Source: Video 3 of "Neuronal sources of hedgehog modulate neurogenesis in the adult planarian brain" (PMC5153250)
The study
The authors work with the asexual freshwater planarian Schmidtea mediterranea (strain CIW4), a flatworm that constantly replaces its neurons. They knock down genes by RNAi, feeding worms bacteria that make double-stranded RNA, and ask what two homeobox transcription factors (nkx2.1 and arx) and hedgehog signalling do in the uninjured nervous system.

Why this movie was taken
It belongs to a set of three behaviour movies: control(RNAi), nkx2.1(RNAi) and arx(RNAi). This file is arx(RNAi). Whole live worms are filmed against a dark background in a single view; there is no fluorescent marker. The behaviours of interest are ordinary locomotion, body posture and muscle contraction, and righting, that is, what a worm does after being turned onto its dorsal side. The usual RNAi schedule in the paper is six feedings, one every third day; the day of filming is not stated. Frame interval, playback speed and scale are not given, and no clock or label is visible in the frames supplied.

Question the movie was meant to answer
How do arx(RNAi) worms move, and how do they behave when placed on their dorsal side?

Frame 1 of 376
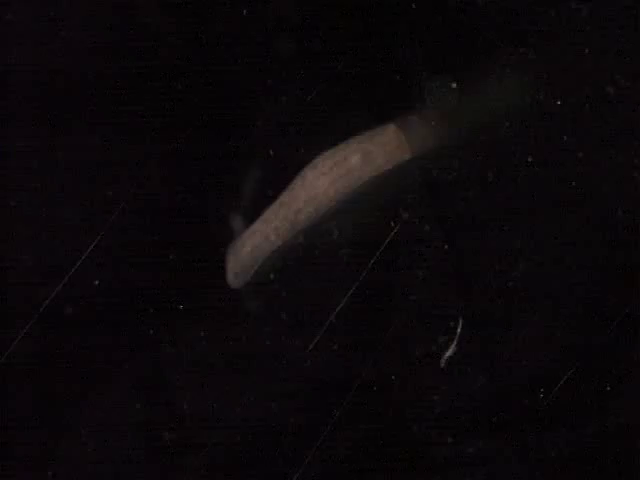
This is a planarian, a flatworm whose two-lobed brain and paired ventral nerve cords are continually rebuilt from neoblasts, its stem cells. Planarians normally glide on beating ventral cilia over secreted mucus, so the body advances smoothly while its shape barely changes (PMC6894859). Circular, longitudinal, diagonal and dorsoventral muscles (PMC11957544), driven by the nervous system, steer and shorten the body and twist it back over when it is inverted.

RNAi against arx removes a transcription factor reported to maintain cholinergic and other ventral-medial neurons. As old neurons are lost without replacement, motor control could weaken. Righting is a demanding test because it needs detection of inversion, asymmetric contraction and renewed ventral grip; ciliary gliding could persist even if that coordination failed.

The worm is whole-bodied in outline and elongated, with a shallow bend and no obvious scrunching, so its muscles are not in strong, body-wide contraction. The rounded, paler end carries one faint dark spot, probably an eyespot, so it is probably the head. The other end stops at an abrupt straight edge, probably because the tail margin is folded or lifted, although a cut edge cannot be excluded from one frame. Which surface faces us remains uncertain. A single frame shows neither movement nor a phenotype.

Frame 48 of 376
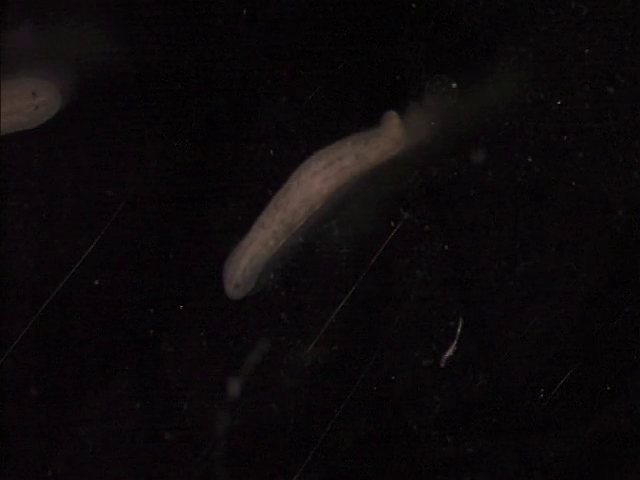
The first worm is reshaping its two ends while staying almost in place, whereas a second worm glides in beside it. The first worm's far end, blunt at the start, draws up by about frame 25 into a small raised nub that then holds, so local body-wall muscle is probably folding or lifting that margin rather than the body ending in a wound. The opposite end first narrows toward an edge-on tip, at about frames 16-33, then broadens again by frame 48, so the head probably tilts and falls back. The dark spot it carries, probably an eyespot, is clearest when it is broad. A spot does not tell us which surface is up: in the inverted control worm of Video 1 the eyespots also show through. I see rocking, but no completed turn.

The newcomer's rounded head carries two dark eyespots and it advances steadily without obvious scrunching, as expected of a worm gliding dorsal side up on its ventral cilia. Thus at least one worm in this arx(RNAi) movie still moves forward.

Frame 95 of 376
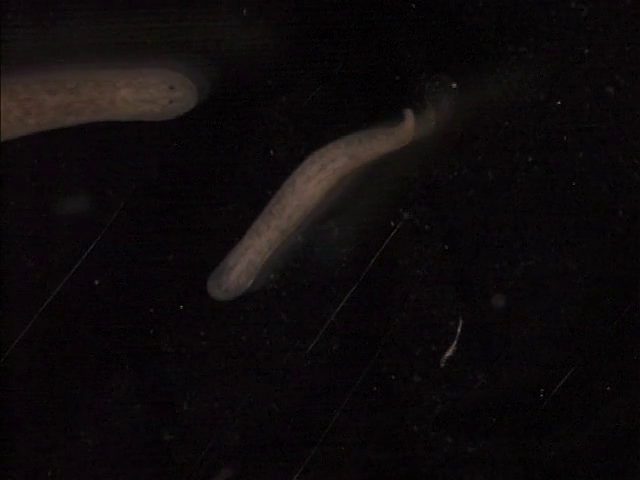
The second worm keeps gliding at a nearly constant pace, probably on its ventral cilia. Its head holds a straight line and the visible body shows no shortening or travelling contraction waves. Both eyespots stay in view, with its ventral surface presumably against the substrate. Basic forward movement and level head posture therefore look intact in this arx(RNAi) animal.

The first worm instead lengthens slowly, by roughly a tenth, and its rear third slims most, probably as circular muscles squeeze while longitudinal muscles relax. Its presumed head stays broad and creeps outward. The opposite end draws out into a thin, hooked tip, best explained as the tail twisted, raised or seen edge-on. A broad, pale head with a dark spot is also what an inverted control worm shows in Video 1 before it turns, so this posture is not a sign that the head has regained grip. The worm is stretching and curling its tail in place, without visible righting.

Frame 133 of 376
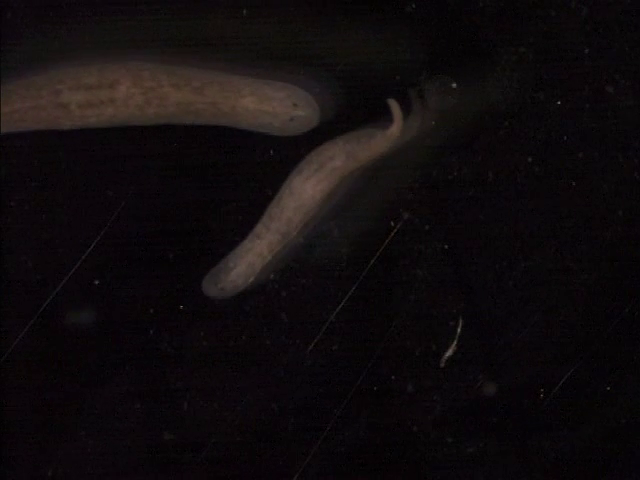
The first worm rocks its trunk without turning over. From frame 97 to about frame 117 the trunk narrows by about a tenth, then by frame 133 it broadens past its starting width and bends into a gentle S, as if it tips partly on edge and then settles flat again. The head hardly moves outward, while the thin tail hook lengthens and curls back more strongly, as expected if the tail is still raised or on edge. Uneven contraction of longitudinal and diagonal muscle could produce this shape; simple squeezing and relaxation of the trunk is also possible. Because the trunk recovers its width with no twist visibly travelling along it, I read this as posture change, perhaps a failed attempt, rather than progress in righting.

The second worm keeps gliding dorsal side up, without visible contraction waves, and its head veers slightly toward its neighbour, probably through mild one-sided muscle shortening. Forward gliding and gentle steering therefore persist in this arx(RNAi) animal. The worms have not visibly touched, so contact is unlikely to explain the first worm's reshaping.

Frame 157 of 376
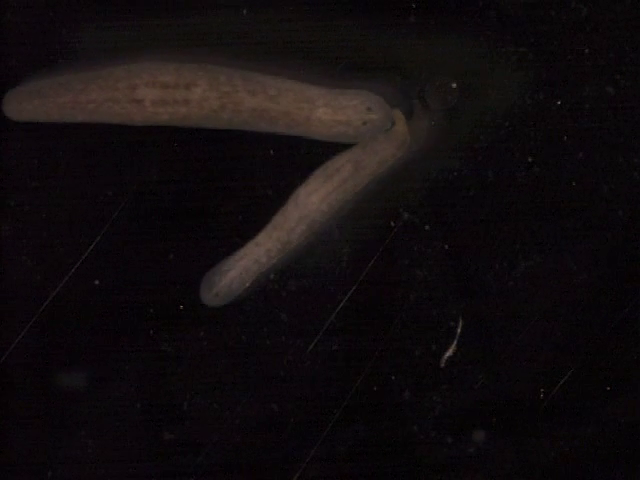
The second worm glides into the first and keeps going, so its cilia probably still drive it while its head meets an obstacle. Its head touches the neighbour's hind flank at about frames 145-149, and its advance shows no clear stop, recoil or scrunching. By frame 157 its front margin is pressed against the other worm's tail, its tip slightly deformed, both eyespots still upward. Its rounded tail has now come into view, showing a smooth, extended body. Planarians sense touch along the head margin, but whether this animal detects the contact is unclear.

The first worm gradually straightens out of its S-bend while its mid-trunk keeps its width, probably as uneven longitudinal contraction relaxes. This begins before contact, so the neighbour did not start it. The tail hook persists until frame 153, then looks shorter and folded against the intruding head; pushing or a local muscle response could explain this. Its head barely advances and its trunk has not turned, so there is no sign of righting.

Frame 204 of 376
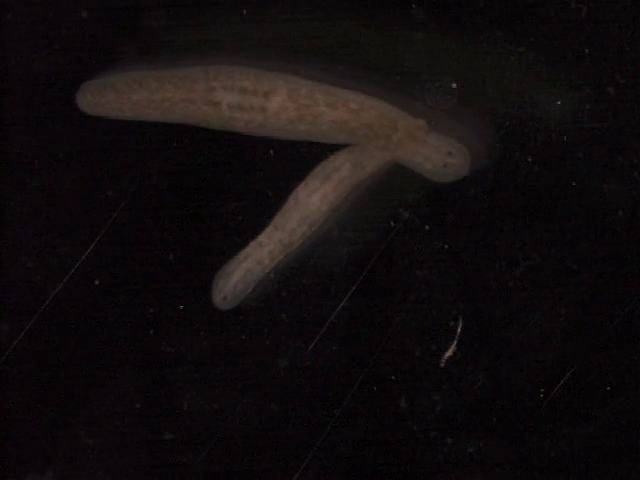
The second worm slows against its neighbour's tail, then climbs over it and glides on, so its cilia and steering muscles overcome a low obstacle without retreat. Its advance falls to about a fifth of its earlier pace, slowest around frames 165-181, then quickens from about frame 183 as its head pushes out past the tail. Both eyespots stay upward, and the first worm's tail tip protrudes as a small bump beyond its far flank, placing the tail underneath. Its head then bends to its right while overall body length stays nearly constant, suggesting one-sided longitudinal contraction rather than scrunching. Poorer ciliary grip on another worm, or a touch response, could explain the slowing.

The first worm neither escapes nor recoils strongly. Its head swings only slightly and its trunk bends near the crossing, through its own muscle or the neighbour's push. Only one dark spot, probably an eyespot, is clear, consistent with a head still inverted or tilted. With its tail now covered, righting is not shown, and this contact confounds the test.

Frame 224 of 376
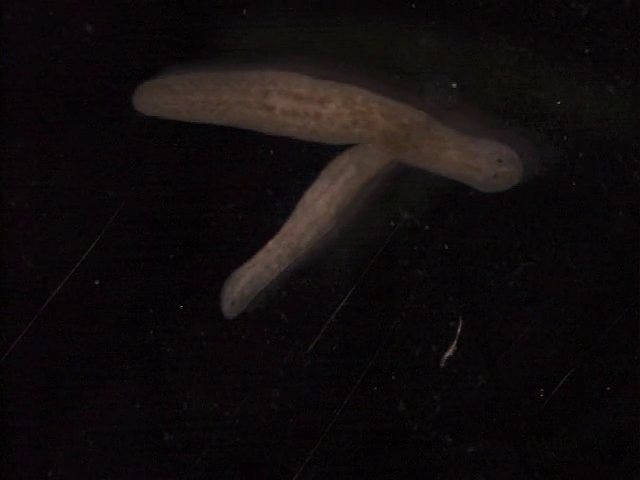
The second worm glides steadily across its neighbour, probably because cilia along its ventral surface keep driving it while only a short stretch of its body lies on the other animal. Its head and tail advance by nearly equal amounts, so body length holds, with no scrunching or travelling contraction wave. The head's rightward bend eases slightly, as if one-sided longitudinal contraction is relaxing, and both eyespots stay upward. The earlier slowing was therefore temporary, and this arx(RNAi) animal retains sustained gliding and a level posture.

The first worm stays nearly in place. Its head creeps outward and narrows from a rounded lobe to an oblique tip, still with one clear dark spot; it is probably tilting on edge, although muscle narrowing the head is possible. Its tail tip disappears beneath the passing trunk, so tail posture cannot be judged. Righting is not shown here, and the overlying worm may be holding it down.

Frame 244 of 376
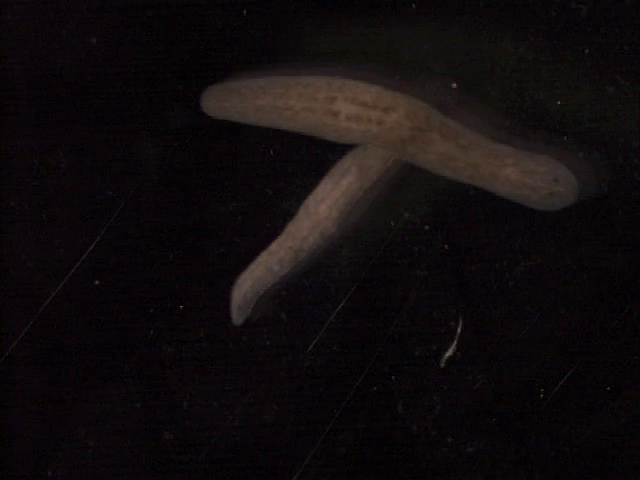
The second worm keeps gliding over its neighbour, probably still driven by ventral cilia. Its head, tail and the paired dark streaks in its mid-trunk advance together, with little change in body length. The part lying on the other worm is now nearer its mid-body, so support shifts backward without visible loss of grip, scrunching or a contraction wave. Both eyespots stay upward, strengthening the evidence that this arx(RNAi) animal retains gliding and posture.

The first worm begins to twist at its head. The head narrows to a pointed, bent tip and its dark spot fades, most noticeably after frame 237, while the visible trunk keeps its width. Diagonal and one-sided longitudinal muscle could turn the head on edge while the trunk stays flat. However, the head shifts slightly in the neighbour's direction of travel, so passive dragging could contribute. With its tail still covered, it shows muscle activity or passive deformation, but no completed righting.

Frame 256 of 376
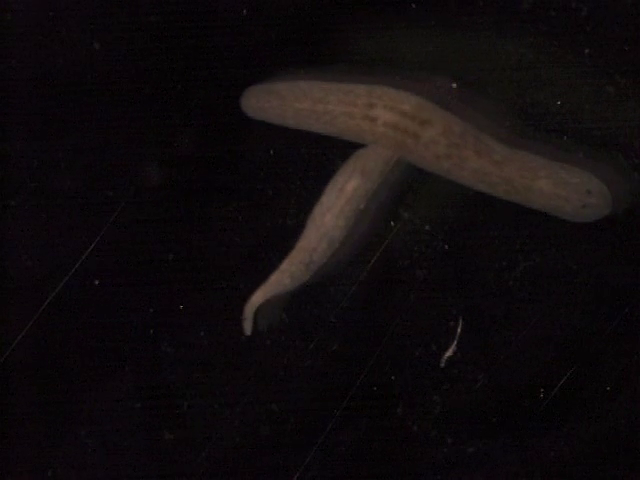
The first worm now twists its free, presumed head end sharply, so its own body-wall muscle is probably active. The tip goes from a bent point at frame 244 to a thin, curved hook by frame 256, progressively rather than in a jerk, while the trunk stays broad and bows into an S. One-sided longitudinal and diagonal contraction could turn this end on edge and perhaps lift it, while the trunk lies flatter. The strongest bend lies far from the crossing, which weakens my suggestion of passive dragging, although the trunk near the contact could still be pulled. The shape resembles the earlier tail hook, and with no clear eyespots the head assignment remains provisional. This is twisting without a visible completed turn.

The second worm glides steadily on, dorsal side up, with head and tail advancing almost equally and no scrunching. Its ciliary propulsion therefore appears to continue even with its mid-body over the neighbour.

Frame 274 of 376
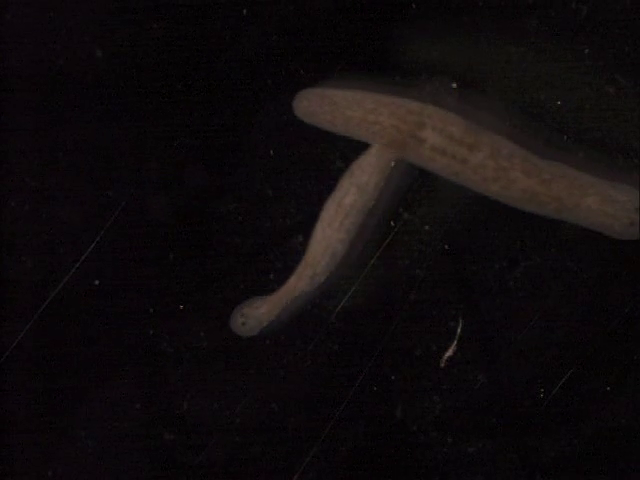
The first worm rolls its free end from edge-on to flat, the clearest sign yet of head-first righting. The thin hook opens into a small lobe by frame 262, then widens steadily into a rounded disc carrying at least one distinct dark eyespot, and probably a fainter second. That makes this end the head, probably now dorsal side up, and the thin hook looks like the edge-on phase of its roll. The inverted control worm in Video 1 passes through the same steps: a pointed tip, an edge-on head, then a rounded disc with both eyespots. The narrow neck behind the disc probably holds the twist, produced by diagonal and one-sided longitudinal muscle; the narrowing reaches further back along the front of the body, while the mid-trunk keeps its width and has probably not yet turned. The head creeps only slightly outward, so renewed ventral grip is not shown, and the tail stays hidden beneath the neighbour; righting remains incomplete.

The second worm keeps gliding across with its tail following smoothly and no scrunching, consistent with continued ciliary drive; its head starts to leave the view.

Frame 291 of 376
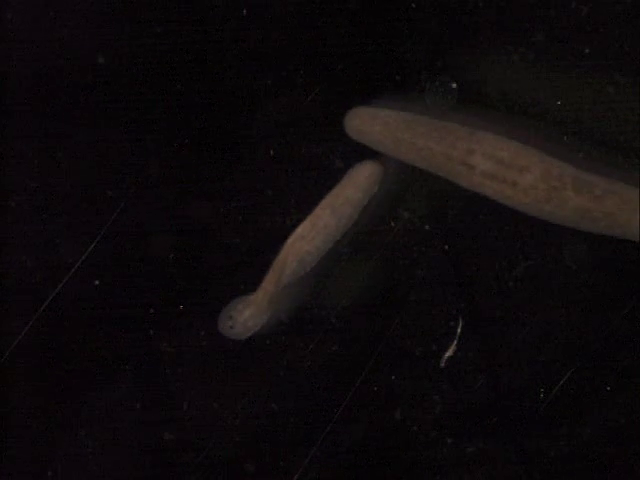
The first worm's righting has reached a clear halfway state: its head is dorsal side up while the trunk probably still has to follow. The head keeps broadening and now shows two eyespots, confirming the second one I thought probable. Just behind it, a narrow neck with an increasingly oblique fold appears to hold the twist, as diagonal and one-sided longitudinal muscle would produce. The flattened head may now grip through its ventral surface, but it creeps outward only slightly, so grip is not proven.

The trunk loses its S-bend, and the tail slips from beneath the neighbour, most quickly after frame 285. The neighbour still covers much of the ground where that tail lay, so longitudinal shortening probably helped draw it out, rather than the neighbour's passage alone. The tail emerges blunt and broad, so the earlier hook has relaxed.

The second worm glides on smoothly, ending the contact that confounded the test.

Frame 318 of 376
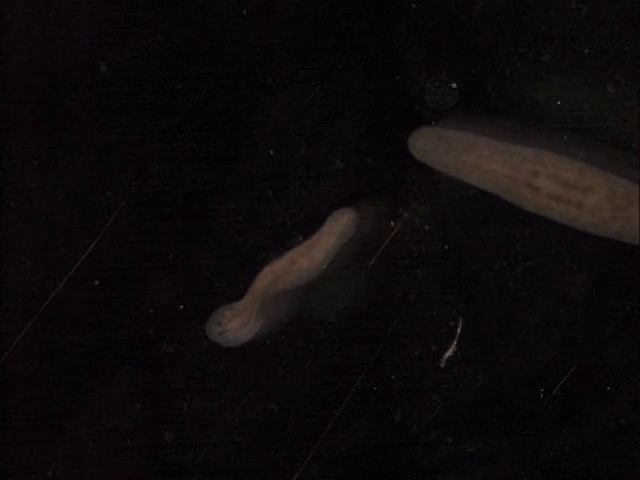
The first worm is carrying its righting backward from the head by pulling its trunk toward the part that has already turned. Its body shortens by roughly a sixth, because the tail draws in much farther than the head creeps out. The tail moves fastest before about frame 300 and then slows, and it keeps coming after the neighbour has moved clear. This supports the worm's own longitudinal muscle as the motor.

Both eyespots stay upward while the flattened head region broadens and lengthens, and the narrow, folded neck opens at its front. More of the anterior body has therefore probably turned ventral side down. A head that holds its ground while the rest is drawn up suggests ventral grip, stronger evidence than before. From about frame 309 the trunk buckles into an S, probably through uneven longitudinal and diagonal contraction. The oblique fold persists, so the turn is still unfinished.

The second worm glides away smoothly, with no contraction wave in its visible part.

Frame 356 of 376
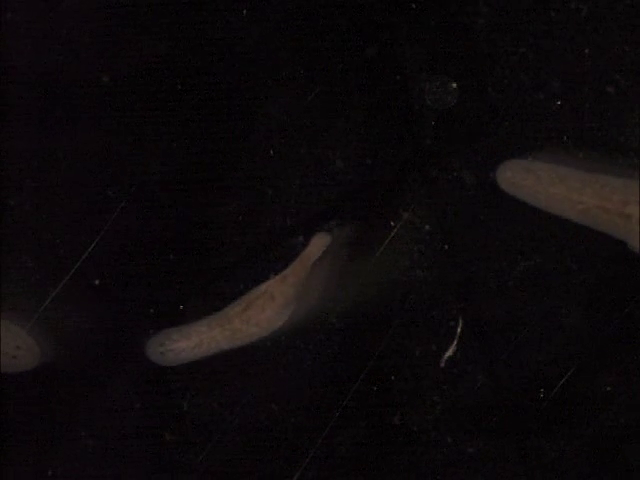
The first worm has turned over about the front two thirds of its body: the twist has travelled backward from neck toward tail, leaving that part dorsal side up. The narrow, folded neck opens at its front by about frame 333 and fully by about frame 341, the trunk then flattens into one continuous broad sheet behind the head, and by frame 356 only the hind end stays narrow, as if still edge-on. Diagonal and one-sided longitudinal muscle probably pass the twist along as each newly turned stretch of ventral surface takes hold.

The head, both eyespots upward, hardly moves until about frame 324 and then advances about three times faster, while the tail hardly moves until about frame 331 and then follows more slowly. The body therefore re-extends by about a seventh after its earlier shortening. Because the head speeds up before the trunk has flattened, ventral cilia under the turned front probably already add thrust, which makes grip more convincing, although muscle elongation could contribute. This arx(RNAi) worm can turn over.

The second worm glides away smoothly, and a third enters head first, eyespots upward.

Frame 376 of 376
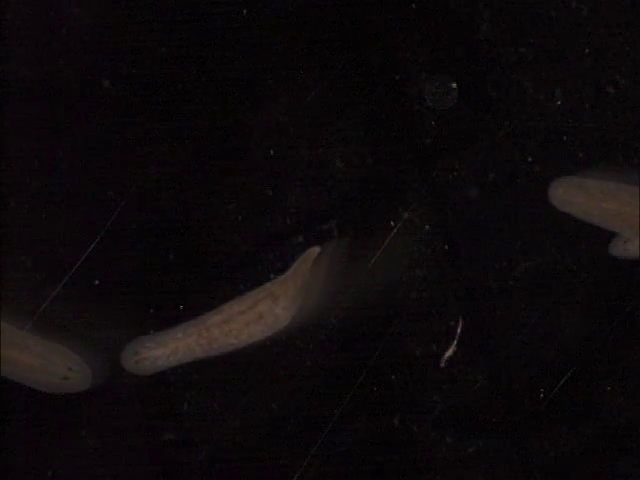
The first worm is finishing its turn and starting to glide. The flat, dorsal-side-up region now reaches almost to the tail, and dark streaks, probably gut branches, run along the trunk. The narrow hind end shortens into a small pointed tip, so only a little twist may remain, though planarian tails also taper. Its tail follows only about half as far as its head advances, so the body is still extending, by about 7% here. The head itself covers only about half the distance of the other two gliders, probably because the hind end does not yet contribute full ciliary thrust.

The second and third worms travel at similar speeds without scrunching; the third approaches the righting worm head-on but does not touch it. A small pale lobe emerging beside the second worm, moving against its direction, is probably part of another worm.

These arx(RNAi) animals therefore keep gliding, steering and head-first righting. Any loss of arx-dependent neurons has not abolished these behaviours. The control worm in Video 1 turns by the same sequence in about half as many frames, but knockdown strength and a common time scale are missing, so subtle slowing cannot be judged.

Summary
Planarians glide on ventral cilia, while body-wall muscle under nervous control steers, shortens and twists the body. The first worm was probably ventral side up at the start. Until about frame 237 it stayed nearly in place, rocking, bending and curling its tail into a hook without turning. Its head then rolled on edge (frames 244-256) and opened flat with eyespots upward (262-291), leaving a twisted neck behind. It shortened by roughly a sixth as the tail was drawn forward (291-318), probably by longitudinal muscle pulling against a gripping head. The head sped up from about frame 324, the neck was open by about 341, the twist passed toward the tail by 356, and by 376 the worm was gliding with only its narrow hind end possibly unturned.

A second worm glided throughout, dorsal side up. It touched the first at about frames 145-149, slowed at 165-181, climbed over it and had left its tail by about 291. A third entered gliding by frame 356.

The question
The movie answers most of it. Locomotion is clear: arx(RNAi) worms glide smoothly, steer and cross an obstacle without visible scrunching (frames 48-291, and the third worm at 356-376), and none shows the sustained whole-body curling of the nkx2.1(RNAi) worms in Video 2. Righting is shown in one worm, head first, from about frame 244, with the halfway state at 291 and a nearly complete turn at 356-376. Placement on the dorsal side is not shown, so the inverted start is inferred from the later turn. The control worm in Video 1 turns by the same sequence, so arx knockdown does not abolish gliding or normal-looking righting. Whether righting is slow cannot be settled. From the head's first tilt to the end of the turn takes about 65 frames in the control and at least 130 here, but the gliders here also cover only about half as much of their body length per frame. A difference in playback, worm size or general speed could therefore explain it; each movie shows one turn, knockdown strength is unseen, and a neighbour lay across this worm from about frame 157 to 291.

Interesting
1. The inverted worm stayed in place for about 240 frames, but the visible turn took only about 130. The control worm of Video 1 likewise stays inverted, bending, for about 125 frames before a turn of about 65. A wait roughly twice as long as the turn is therefore not evidence of an arx defect, and neither movie shows when the worm was inverted. Timing delay and turn separately in many isolated control and arx(RNAi) worms would test for a subtler effect.

2. The head rolled while a neighbour covered the tail. The contact might have anchored the tail or delayed the turn; it is not needed to start one, because the control worm turned with no worm lying on it. Confidence in any effect is low. Lone inverted worms could be compared with worms touched or lightly pinned at the tail.

3. The turned head stayed nearly still while the tail was drawn in, then the body re-extended. The control worm also shortened during its head roll and lengthened afterwards, so this is probably the normal way to right. It suggests that the head anchors first and muscle pulls before cilia add thrust. I am fairly confident of the sequence, less so of the mechanism. Side-view filming on low-adhesion surfaces, and knockdown of ciliary genes, could separate grip, muscle and cilia.

